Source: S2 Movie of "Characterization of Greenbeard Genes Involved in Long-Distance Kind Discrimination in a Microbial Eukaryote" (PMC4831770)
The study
The authors mix germinating asexual spores (conidia; once germinated, called germlings) from the laboratory strain and wild isolates, and ask how genetic background affects chemotropic interactions, meaning reoriented growth of germlings toward each other, which can lead to cell fusion.

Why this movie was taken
It follows one mixture of two genetically different strains live. FGSC 2489, the laboratory strain, expresses cytoplasmic GFP (green). JW161, a wild isolate, is stained with FM4-64, a membrane-selective endocytic dye (red). Fluorescence is overlaid on a transmitted-light image in a single panel. A companion movie shows FGSC 2489 mixed with another isolate, P4472. Filming began about 4 h after inoculation, with one picture every 30 s; the printed clock runs from 00:00:00 to 02:39:30 h. Black and yellow arrows were added by the authors to point out particular germlings or pairs. The caption gives a 10 µm scale bar, but none is evident in the first and last frames.

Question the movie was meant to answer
When germlings of these two strains lie near each other, how do they grow relative to same-strain and other-strain neighbours?

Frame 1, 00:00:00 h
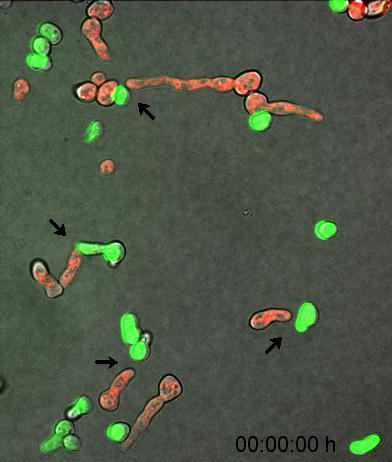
These are *Neurospora crassa* conidia about 4 h into germination, when each spore swells, polarizes and pushes out a germ tube that extends by delivering vesicles carrying wall and membrane material to its tip. In work on genetically identical germlings, neighbours sense an unidentified diffusible attractant and take turns signalling, with the MAP kinase MAK-2 and the protein SO alternating at opposing tips. The tips turn toward each other, touch, dissolve the intervening walls and fuse, so that single spores become one network sharing nutrients and nuclei. This mixture asks whether that dialogue also works between FGSC 2489, filled with cytoplasmic GFP, and JW161, whose membranes carry FM4-64.

The strains are at uneven stages: several JW161 germlings already have long tubes with dye on internal membranes, a sign of endocytic uptake, while most FGSC 2489 cells are still round or short. All four arrows mark mixed pairs. In one, the two strains' tips already meet; in the others, a JW161 tip lies a short distance from an FGSC 2489 cell. No GFP is evident inside JW161 cells, so there is no sign of cytoplasmic mixing. A single frame cannot separate attraction from chance placement; whether tips turn, ignore or pass their neighbours will tell.

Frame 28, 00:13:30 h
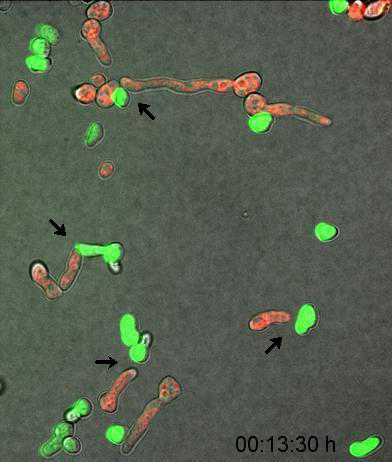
JW161 germlings keep extending at their tips, but none clearly homes onto an FGSC 2489 cell. The most informative is the long JW161 tube near the upper arrow: over 13 minutes its tip advances by about half a tube width and ends up alongside the FGSC 2489 cell, tilted slightly away rather than bent into it. Its course may be undirected, or it could be responding to the JW161 spores just beyond, so this alone does not show indifference. Another JW161 tube, growing out beside an FGSC 2489 spore, lengthens farther into open space, so slow approach is not simply a lack of growth.

In the touching pair, the FGSC 2489 cell is growing too: the nub on the far side of its spore becomes a short second tube, directed away from JW161. Its first tube stays in contact without visible GFP entering JW161, suggesting that no open cytoplasmic bridge has formed. The two lower arrowed gaps barely change, and their FGSC 2489 cells send out no obvious tip toward JW161. Thinner FM4-64 signal accompanies a focus shift and cannot be read as altered endocytosis.

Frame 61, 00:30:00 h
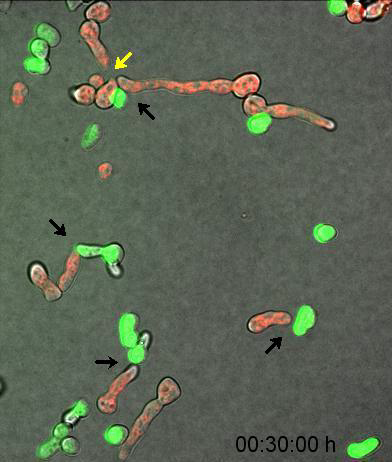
JW161 cells now show their first hint of same-strain attraction. At the site marked by the new arrow, a rounded JW161 spore has pushed out a pointed outgrowth toward the tip of the JW161 germling above, while that tip has advanced slightly toward it. The outgrowth emerges from the side facing its sister cells, even though an FGSC 2489 cell is pressed against its flank. This probably reflects polarity machinery recruited to the side receiving the attractant. The long JW161 tube also curves slightly farther past the FGSC 2489 cell toward this same gap and lies right beside the outgrowth, so either JW161 neighbour could be the source, and undirected growth remains possible.

In the lower mixed pair, the JW161 tip lengthens until it nearly touches the FGSC 2489 cell. That cell sends no tip back, so straight growth into an obstacle explains this as well as homing does. The right-hand gap narrows by nearly half, but both cells are enlarging slightly and neither bends or sends out a tip, so swelling is enough to explain it. In the touching pair, the FGSC 2489 cell's second tube keeps lengthening away from JW161, and there is still no GFP transfer.

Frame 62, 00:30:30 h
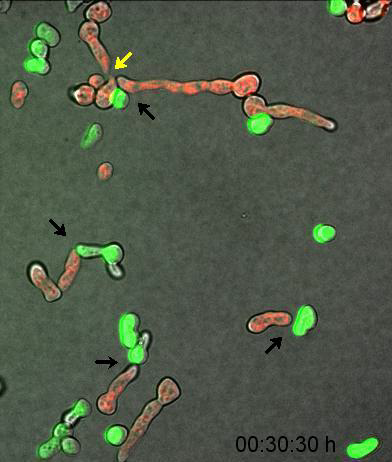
Thirty seconds is too short for these germlings to change course, and no tip measurably advances or turns. Germ tubes here have needed many minutes to cover about half a tube width. The JW161 tip and the pointed spore outgrowth facing it look slightly closer, but cell outlines sharpen across the whole field with a small refocus, so this is not evidence of growth or contact. The three separated mixed pairs keep their spacing, and the touching pair still shows no GFP entering JW161.

Inside the long JW161 tube, the FM4-64-bright patches and the dark pockets between them are rearranged while the tube's outline stays put. The dark pockets are probably organelles whose interiors exclude the dye, such as vacuoles or nuclei. Organelles can move along a hypha within seconds, far faster than its wall extends, but the refocus also samples a different depth, so real transport cannot be separated from it here.

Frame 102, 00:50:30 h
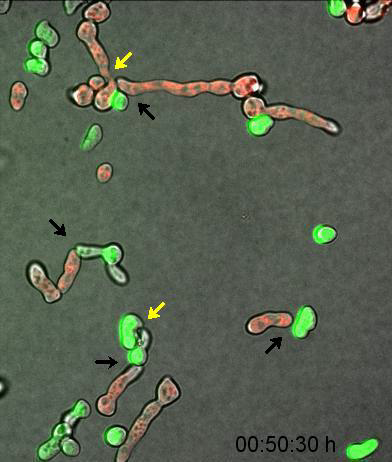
FGSC 2489 germlings now respond to a same-strain partner. In the newly arrowed pair, the larger cell, smooth-sided before, bulges from its upper flank toward the short germ tube of its smaller neighbour, leaving a notch below where they face each other. New growth on that side suggests that attractant from the tube tip has recruited polarity machinery there, and that this strain can signal and respond. Since both cells carry GFP, it cannot report whether they fuse.

The JW161 tip and the outgrowth facing it now look joined end to end, consistent with contact, though an open pore is not resolved.

Mixed pairs differ. Where JW161 touches an FGSC 2489 tube, the FGSC 2489 cell lengthens its other tube away from the contact. In the lower pair, the JW161 tip shifts sideways along the FGSC 2489 cell, which sends nothing back, weakening the homing explanation. In the right-hand pair, only a hairline now separates the cells, yet neither has bent or formed a tip, as expected if they are simply swelling together. No GFP enters JW161. The JW161 spore at the far end of the long tube gains a bright edge, possibly a new outgrowth.

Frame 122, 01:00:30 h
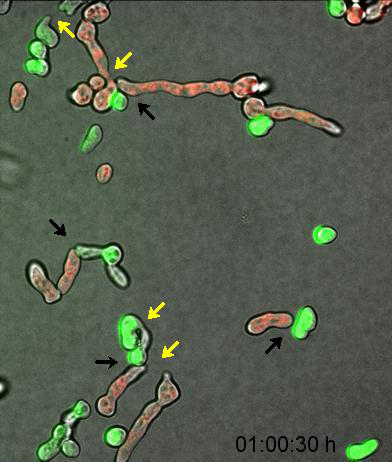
Both strains now open new same-strain exchanges, with growth from both partners. A JW161 germling that already has a long tube pushes a narrow second tip from the opposite end of its spore, while the JW161 tip beside the lower FGSC 2489 cell slides farther past that cell and leans toward the newcomer. Polarity machinery has probably been re-established at a fresh site by attractant. The tips are not yet aligned and an FGSC 2489 cell lies nearby, so the target is inferred.

Near the upper edge, a GFP-filled cell draws out a pointed, curved tip toward a dimmer, apparently FGSC 2489 neighbour, which extends toward it in return. In the earlier FGSC 2489 pair, the tube and bulge now seem to meet, though GFP cannot show fusion here.

The other mixed pairs stay put with no visible GFP transfer, although the same cells' neighbours are growing. The long JW161 tube's tip has stalled while a bright outgrowth lengthens from its spore, perhaps out of focus.

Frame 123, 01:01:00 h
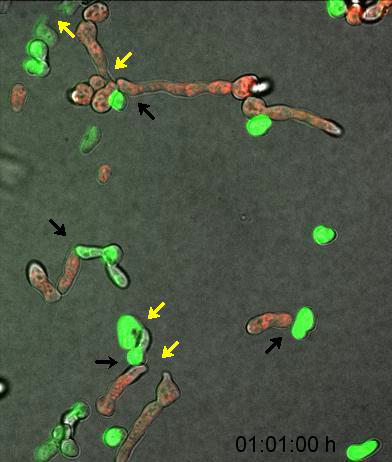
The germlings make no measurable growth or turn in these 30 seconds, as expected when their tips need many minutes to change course. The focal plane shifts instead, so the brighter GFP in several FGSC 2489 cells and the patchier FM4-64 along the long JW161 tube cannot be read as new protein synthesis or altered endocytosis.

The new plane does sharpen one test. In the touching mixed pair, GFP now fills the FGSC 2489 tube up to the contact, yet the JW161 side shows none. Soluble GFP would be expected to spread quickly through an open pore, so the cytoplasms are probably still separate, although a very recent or blocked pore cannot be excluded. The dim neighbour at the upper edge also shows GFP, supporting its identity as FGSC 2489; that pair's curved tip blurs rather than retracts. The JW161 tip and newcomer near the lower FGSC 2489 cell remain apart.

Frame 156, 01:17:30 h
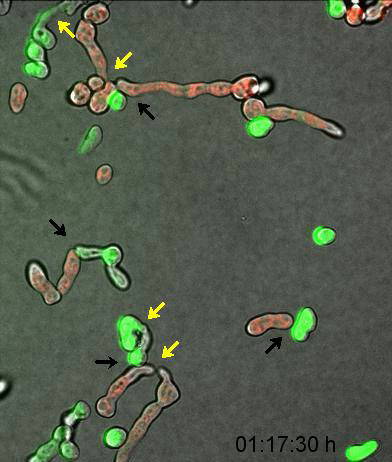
The JW161 pair near the lower FGSC 2489 cell now shows clear mutual homing, settling the target left open earlier. One tip grows on past the FGSC 2489 cell and flattens its course toward its sister, while the newcomer's outgrowth narrows, lengthens and bends back to meet it. Only a small gap remains, with no visible contact. Both tips steer, so this is hard to explain as straight growth. Each probably keeps shifting its site of vesicle delivery toward its partner's attractant; MAK-2 and SO would be the expected machinery, but neither is labelled here. The JW161 tip passes close by an FGSC 2489 cell that sends nothing back, so proximity alone is not enough.

At the upper edge, the FGSC 2489 cell's curved, GFP-filled tube reaches its same-strain neighbour, apparently in contact, though the change in focus also makes it clearer and fusion is unresolved. The other mixed pairs hold position, still without visible GFP in JW161.

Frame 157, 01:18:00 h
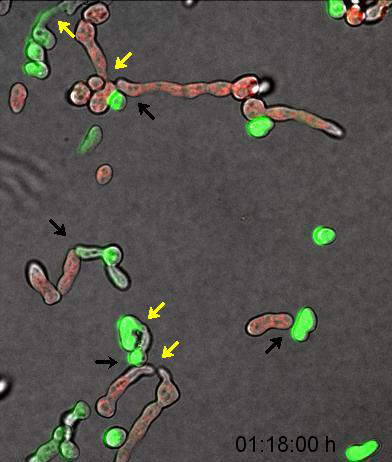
The germlings neither advance nor turn measurably in these 30 seconds. The converging JW161 tips beside the lower FGSC 2489 cell still leave the same small gap. This does not mean their dialogue has paused: in genetically identical germlings, MAK-2 and SO swap places at the tips over several minutes, and neither is labelled here.

Inside the long JW161 tube, the FM4-64 patches and the dye-poor pockets between them shift while the wall stays still. This fits organelles moving along the cytoplasm much faster than the tip grows, though a small focus change could contribute.

The faint haze in the GFP channel drops over empty medium and cells alike, so it is background rather than a loss of GFP. With it gone, the JW161 cell in the touching mixed pair still shows no distinct GFP filling beyond the contact, which continues to favour separate cytoplasms.

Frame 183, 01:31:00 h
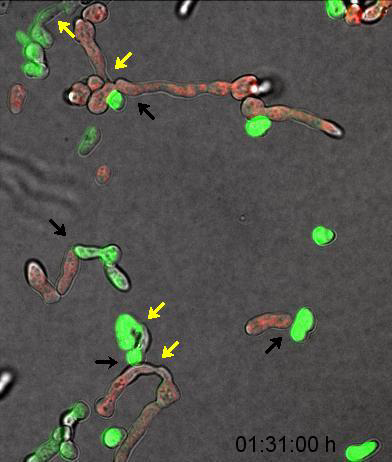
The two JW161 germlings beside the lower FGSC 2489 cell complete their homing. Their opposing tips narrow the last gap to a hairline by about 01:21 and have joined in a continuous arch by about 01:26, with neither tip growing past the other. Mutual steering has therefore ended in tip-to-tip contact, where growth probably stops as the cells switch from extension to adhesion and wall remodelling. In other *N. crassa* germlings, that step precedes wall breakdown and membrane merger. Both partners carry FM4-64, and no pore is resolved, so fusion is likely but unproven. The FGSC 2489 cell next to the arch still sends out no tip toward it.

At the upper edge, a previously round FGSC 2489 spore in the cluster puts out its first tube, away from its GFP-filled neighbours and aimed at no visible partner. This looks like ordinary germination and shows that late FGSC 2489 spores are viable.

In the touching mixed pair, GFP brightens along the FGSC 2489 tubes right up to the contact, largely as the focus changes, yet JW161 shows no distinct GFP. Prolonged contact alone has still not led to detectable cytoplasmic mixing. The other mixed pairs also hold position without turning toward each other.

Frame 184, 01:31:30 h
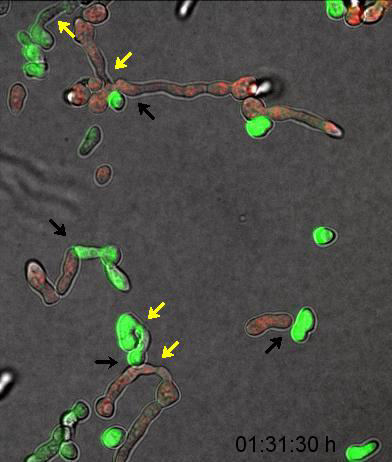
The germlings make no measurable growth or turn in these 30 seconds. The JW161 arch stays joined, its tips neither overshooting nor pulling apart, as expected if extension has given way to adhesion and wall remodelling. FM4-64 still labels one arm more strongly than the other, with a fairly abrupt change near the join. Dye-bearing membranes have therefore not visibly evened out, which fits an unopened contact but does not exclude a new pore, because organelles can mix slowly. The weaker-dyed partner also gives a faint signal in the GFP channel, far below that of FGSC 2489 cells; this is probably autofluorescence or background rather than transferred GFP.

A focus change better reveals the FGSC 2489 pair above: GFP follows the smaller cell's curved tube up to the larger cell's bulge, enclosing a small gap. This supports the earlier reading of contact, but not fusion. The FGSC 2489 cells still send no new tips toward JW161, and the touching mixed pair shows no distinct GFP transfer.

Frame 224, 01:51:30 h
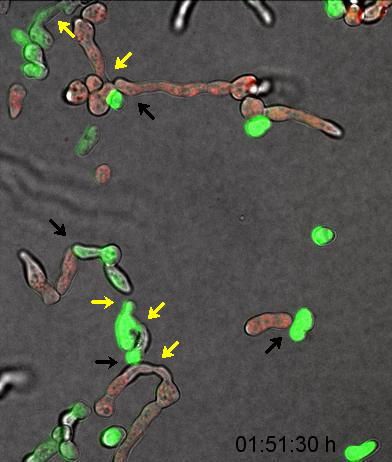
The larger FGSC 2489 cell opens a second same-strain exchange, this time from the end opposite its JW161 neighbours. Its smooth upper end first sharpens into a point, then becomes a narrow GFP-filled tip aimed at the tube end of the FGSC 2489 germling above. A gap of roughly one tube width remains, and that tube end barely advances, so mutual homing is not yet shown. The cell has probably assembled polarity machinery at a new site facing an attractant source, although it already appears to contact its smaller sister. It can clearly still grow, yet it sends nothing toward the JW161 arch, which lies just beyond that sister.

In the touching mixed pair, the JW161 cell in contact does not visibly lengthen, and GFP remains absent from its cytoplasm. A second JW161 cell, abutting its base across a visible wall, extends a tapered tip into open medium. Two hyphae at another depth, strain unreadable, also advance in from the upper edge. The JW161 arch stays joined. GFP fades along the smaller FGSC 2489 cell's curved tube, perhaps through vacuole expansion or refocus, so it does not reveal fusion.

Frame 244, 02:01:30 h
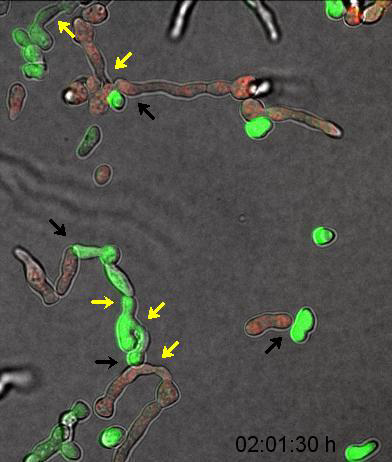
The larger FGSC 2489 cell completes its second same-strain approach. Its narrow tip lengthens until, by about 02:00, it meets the tube end of the FGSC 2489 germling above and goes no farther. That tube end advances only slightly, so most of the gap is closed from one side. Growth aimed at a partner and halting on contact fits chemotropism followed by a switch to adhesion and wall remodelling. The upper germling's GFP nearly doubles before the gap closes, together with a refocus, so this is not protein passing through a pore. It briefly matches the approaching tip while the two are still apart, so equal GFP here is no proof of fusion.

That upper germling is a useful internal comparison: one end now meets its own strain, while the other still touches a JW161 cell that shows no GFP and does not visibly lengthen. The second JW161 cell abutting that one slowly extends its tip away into open medium. The JW161 arch stays joined. GFP reappears in the smaller FGSC 2489 cell's curved tube with refocus, so its earlier fading was probably focal rather than vacuolar.

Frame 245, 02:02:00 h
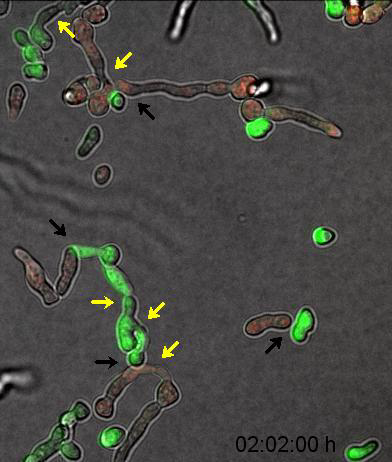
The germlings make no measurable growth or turn in these 30 seconds. The newly joined FGSC 2489 tip stays against the tube end above, neither overshooting nor pulling back, as expected if extension has given way to adhesion and wall remodelling. The narrow junction between them persists, and no pore is resolved.

GFP drops in the larger cell and its tip, bringing them closer in brightness to the upper germling. This looks like cytoplasm equalizing through a new pore, but isolated FGSC 2489 spores with no partner dim as well, and FM4-64 weakens across JW161 cells, so a focus change explains it better. The new plane shows GFP-poor interiors in some spores, probably vacuoles that exclude the cytoplasmic protein.

The JW161 arch remains joined. In the touching mixed pair, GFP still ends at the contact with no distinct filling of JW161, and the other mixed pairs send no tips toward each other.

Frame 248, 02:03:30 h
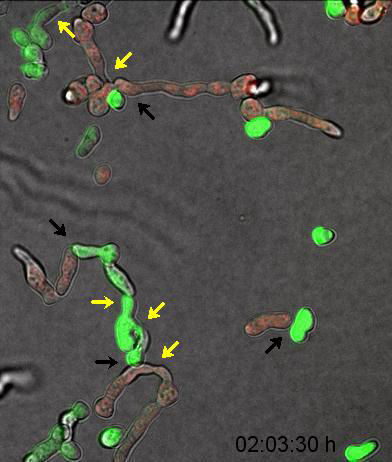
The germlings neither extend nor turn measurably over these 90 seconds. The joined FGSC 2489 tip holds its position, and the JW161 arch stays intact, consistent with both contacts being past the homing phase.

The informative change is an abrupt refocus in the last 30 seconds. GFP rebounds in the larger FGSC 2489 cell and its tip, and also in isolated spores, so the earlier dimming was focal and not cytoplasm equalizing through a pore. The order of brightness even reverses at the junction: the upper germling had looked brighter than the tip, and now the tip is about one and a half times brighter than the upper germling. Soluble GFP cannot redistribute that way and back, so the step at this junction reports the depth being sampled and says neither that a pore is open nor that it is closed.

The JW161 arch shows a smooth continuous outline and more similar FM4-64 in its two arms than at 01:31:30. Membrane mixing could produce this, but the refocus prevents that conclusion. GFP still stops at the touching mixed contact, and the other mixed pairs remain unresponsive.

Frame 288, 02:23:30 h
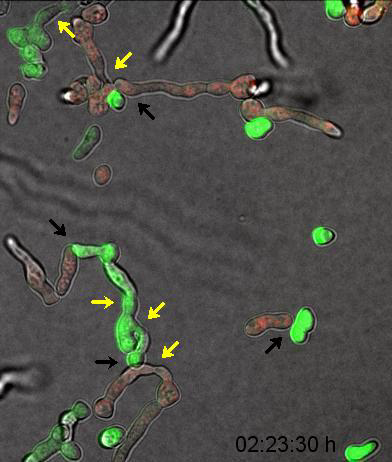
The newest FGSC 2489 contact persists, but GFP does not settle whether a pore has opened. The tip stays roughly one and a half to two times brighter than the germling above until about 02:20:30, then the difference shrinks in abrupt steps as the focus shifts. A similar match was seen before these cells touched, so the late evening-out is not evidence of mixing. The larger cell's body does dim modestly, mostly in the first ten minutes, while GFP-poor pockets appear inside it and isolated FGSC 2489 spores stay bright. Vacuoles excluding GFP would explain this, and the upper germling does not brighten in step, as dilution through a pore would predict.

The touching mixed pair makes a useful contrast. The upper germling's other end still abuts a JW161 cell, where GFP stops, and that cell sends out nothing new. The second JW161 cell abutting it extends its tip about another tube width or slightly more into open medium, so JW161 growth continues without being directed at FGSC 2489. The JW161 arch stays joined, the FGSC 2489 cell beside it sends out no tip, and the other mixed pairs remain unresponsive.

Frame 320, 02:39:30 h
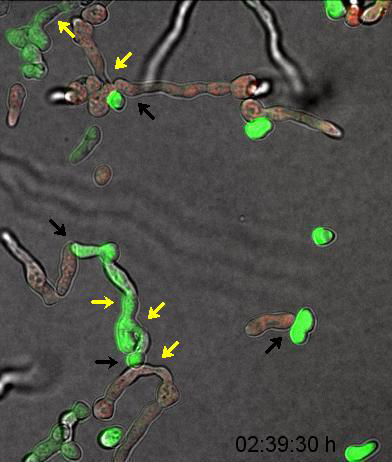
The germlings keep growing where they have no partner and hold still where same-strain tips have met. Two hyphae at another depth, strain unreadable, each advance about two tube widths, one passing across the long JW161 tube. A JW161 spore's outgrowth and the tip of the second JW161 cell beside the touching mixed pair also lengthen into open medium, and a lone FGSC 2489 germling elongates slightly. Conditions therefore still support growth. The JW161 arch and the FGSC 2489 contacts stay joined.

GFP across the newest FGSC 2489 contact remains only moderately uneven and varies with focus, so fusion there stays open. In the touching mixed pair it still stops at JW161. In the right-hand pair, the JW161 tip lies against an FGSC 2489 cell with no further change and no answering growth.

In this movie, both strains home on their own kind but not visibly on each other. The block could lie in producing the attractant, recognising it, or reinforcing the exchange once begun: in wild *N. crassa*, partners with mismatched *doc* alleles fail to reinforce chemotropic interactions (PMC6455062). No marker here distinguishes these.

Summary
*Neurospora crassa* germlings grow by delivering vesicles to polarized tips. In work on identical germlings, partners alternate signalling, home on each other and fuse. Here, JW161 germlings begin further advanced than most FGSC 2489 cells. By 00:30:00 a JW161 spore pushes an outgrowth toward a sister tip, and they appear joined by 00:50:30, when an FGSC 2489 cell also bulges toward its sister's tube. From about 00:54:30 another JW161 spore opens a second tip. It and a JW161 tip passing an FGSC 2489 cell bend together, leave a small gap at 01:18:00 and join as an arch by about 01:26. At the upper edge, FGSC 2489 neighbours also come into apparent contact by 01:17:30. After 01:31:30 the larger FGSC 2489 cell opens another tip, reaching a second sister by about 02:00. These contacts persist to 02:39:30 while tips elsewhere extend. Fusion is likely but unproven, because same-strain partners share one label and GFP differences across the newest contact follow focus.

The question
Germlings of both strains reorient toward their own kind, opening new growth sites and bending until tips meet (00:30:00 to 00:50:30, 00:54:30 to 01:26:30, 01:31:30 to 02:01:30). Mixed neighbours show no convincing mutual attraction. They stay put, pass each other or touch without a reply, and GFP never visibly enters JW161. In the companion mixture with P4472, GFP does spread into a partner while its donor dims, so such transfer would probably have been seen here. The clearest comparison is 01:18:00 to 02:01:30, where JW161 tips meet beside an unresponsive FGSC 2489 cell. The movie answers clearly for these germlings, but only partly for the strains: pairs are few, some FGSC 2489 cells hardly germinate, and the right-hand pair comes to lie in contact by about 01:10, through swelling rather than visible homing. It cannot tell a difference in attractant or its recognition from a failure to reinforce the dialogue, as occurs between wild strains with mismatched *doc* alleles (PMC6455062).

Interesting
1. The larger FGSC 2489 cell engages two sisters in sequence, the second largely from one side (01:31:30 to 02:01:30). Contact may not end signalling competence. The sequence is clear, but fusion at the first contact is not. Mixing GFP- and mCherry-labelled FGSC 2489, with MAK-2 or SO tagged, would show when each pore opens and whether the dialogue restarts.

2. The JW161 newcomer opens its second tip opposite an existing long tube (00:54:30 to 01:26:30). Attractant may override the established growth axis, though a default second germination site is possible; confidence is moderate. Moving the partner with optical tweezers while imaging a Cdc42/Rac activity reporter would separate these.

3. GFP stops at the mixed contact for over two and a half hours. The JW161 cell in contact does not visibly lengthen, while the JW161 cell abutting it grows away from about 01:50. Adhesion or wall breakdown may never start, or a pore may have been sealed. Non-fusion seems more likely, without visible cell collapse. Photoactivated GFP, a death dye and electron microscopy of that contact would test this.

